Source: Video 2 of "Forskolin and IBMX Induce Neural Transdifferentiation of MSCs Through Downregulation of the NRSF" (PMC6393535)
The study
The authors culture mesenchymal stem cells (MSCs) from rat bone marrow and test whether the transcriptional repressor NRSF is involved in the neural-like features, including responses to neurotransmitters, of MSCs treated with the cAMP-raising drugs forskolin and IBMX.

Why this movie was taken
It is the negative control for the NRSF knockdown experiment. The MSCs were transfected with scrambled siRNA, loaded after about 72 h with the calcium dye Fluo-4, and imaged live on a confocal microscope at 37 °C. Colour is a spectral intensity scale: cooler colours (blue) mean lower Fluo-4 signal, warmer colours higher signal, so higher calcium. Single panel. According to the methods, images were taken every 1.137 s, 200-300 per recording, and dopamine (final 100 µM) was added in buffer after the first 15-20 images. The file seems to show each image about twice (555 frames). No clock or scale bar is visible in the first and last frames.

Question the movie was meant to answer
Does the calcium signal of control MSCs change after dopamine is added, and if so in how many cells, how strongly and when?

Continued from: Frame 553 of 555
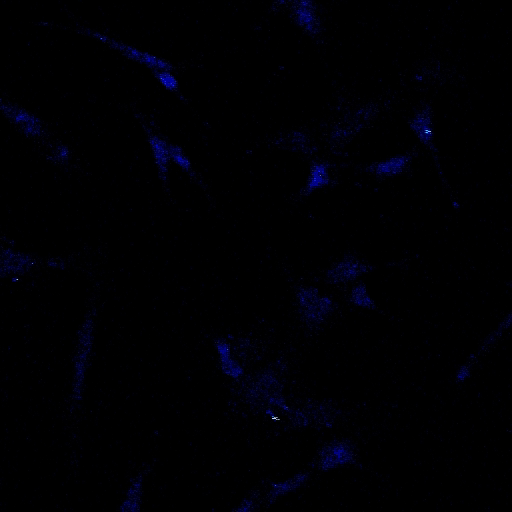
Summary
At rest, these MSCs keep cytosolic calcium low by pumping it into the endoplasmic reticulum and out of the cell. Fluo-4 showed no rise for about 39 images, then climbed in the slender spindle cell, the triangular cell's faint neighbour and a few others. Dopamine was due after images 15–20, so this lags it by some 20–25 images. Every image is distinct: at the stated 1.137 s the onset falls near 44 s and the movie lasts about 10.5 minutes. With more than the usual 200–300 images a faster rate is possible, and all times would then shrink together. More cells joined over about 50 images, each with its own delay and strength. IP3-driven store release could explain the rapid rises, and influx may have sustained the slow declines, but the movie tests neither.

The rounded cell was recovering within about ten images of its peak, whereas the first responder took about three minutes to near its starting signal. Around half of the responders paused or rose again during recovery. The larger triangular cell peaked near images 57, 147 and 212, and the brighter paired spindle cell near 56, 142 and 194. By image 271 most cells were at or below their starting signal. They then stayed quiet, apart from an isolated rise in the right-edge slender cell near image 309 and a slight one in the small triangular cell near 420. Removal had presumably overtaken supply as stimulation waned. Desensitisation, dopamine loss and incompletely refilled stores remain possible reasons for the quiet.

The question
Yes: calcium rose in control cells after the expected addition. Of 25 visible cells, 22 at least doubled their displayed signal, peaking at about 2–6 times the start (median near 4). They reached half their rise between images 42 and 96, 18 of them by image 63. The compact cell, the elongated cell beside the spread central cell and the faint cell left of the small triangular cell did not clearly rise. This is widespread compared with noradrenaline in adipose MSCs, where about 7% of cells released calcium (PMC5011778), though cells and stimulus differ.

The movie answers how many, how strongly and when, on a display scale rather than calibrated calcium. Compare frame 1 with 47–61 (onset), 81–107 (late responders), 129–211 (repeat rises) and 271–553 (rest). Dopamine as the cause is unproven without a marked addition and a buffer-only control. The effect of NRSF needs the knockdown movie.

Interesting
First, many cells dimmed by about 5–15% from image 30, just before the first rises, without sideways movement. The faint cell left of the small triangular cell and the elongated cell beside the spread central cell never regained their starting signal, and nearly all cells, responders or not, ended below theirs, mostly by 20–40%. Simple bleaching should have continued, yet most signals were nearly flat after about image 340. A lasting focus change on addition, or a true fall in resting calcium, could explain it. Confidence in the cause is low; ratiometric dye with z-stacks would test it. The late rises in the upper-left and broad cells, to about two and four times their start, are too large to be recovery from this dip.

Second, the repeated rises came at different times in separate cells while neighbours fell, so they could be irregular store oscillations. I am fairly sure of the rises, but not of the mechanism. The late rise in the right-edge cell might even be spontaneous, as MSCs show such oscillations (PMC5397732). Calcium-free buffer, then IP3-receptor or phospholipase C inhibition, would test the mechanism; a longer baseline would test spontaneity.

Third, touching cells responded independently, suggesting differences in receptors or stores, or weak coupling. The slender cell beside the rounded cell rose from its middle, not from their contact. I am moderately sure. Local dopamine puffs with gap-junction blockade, then receptor staining of the same cells, would separate these.

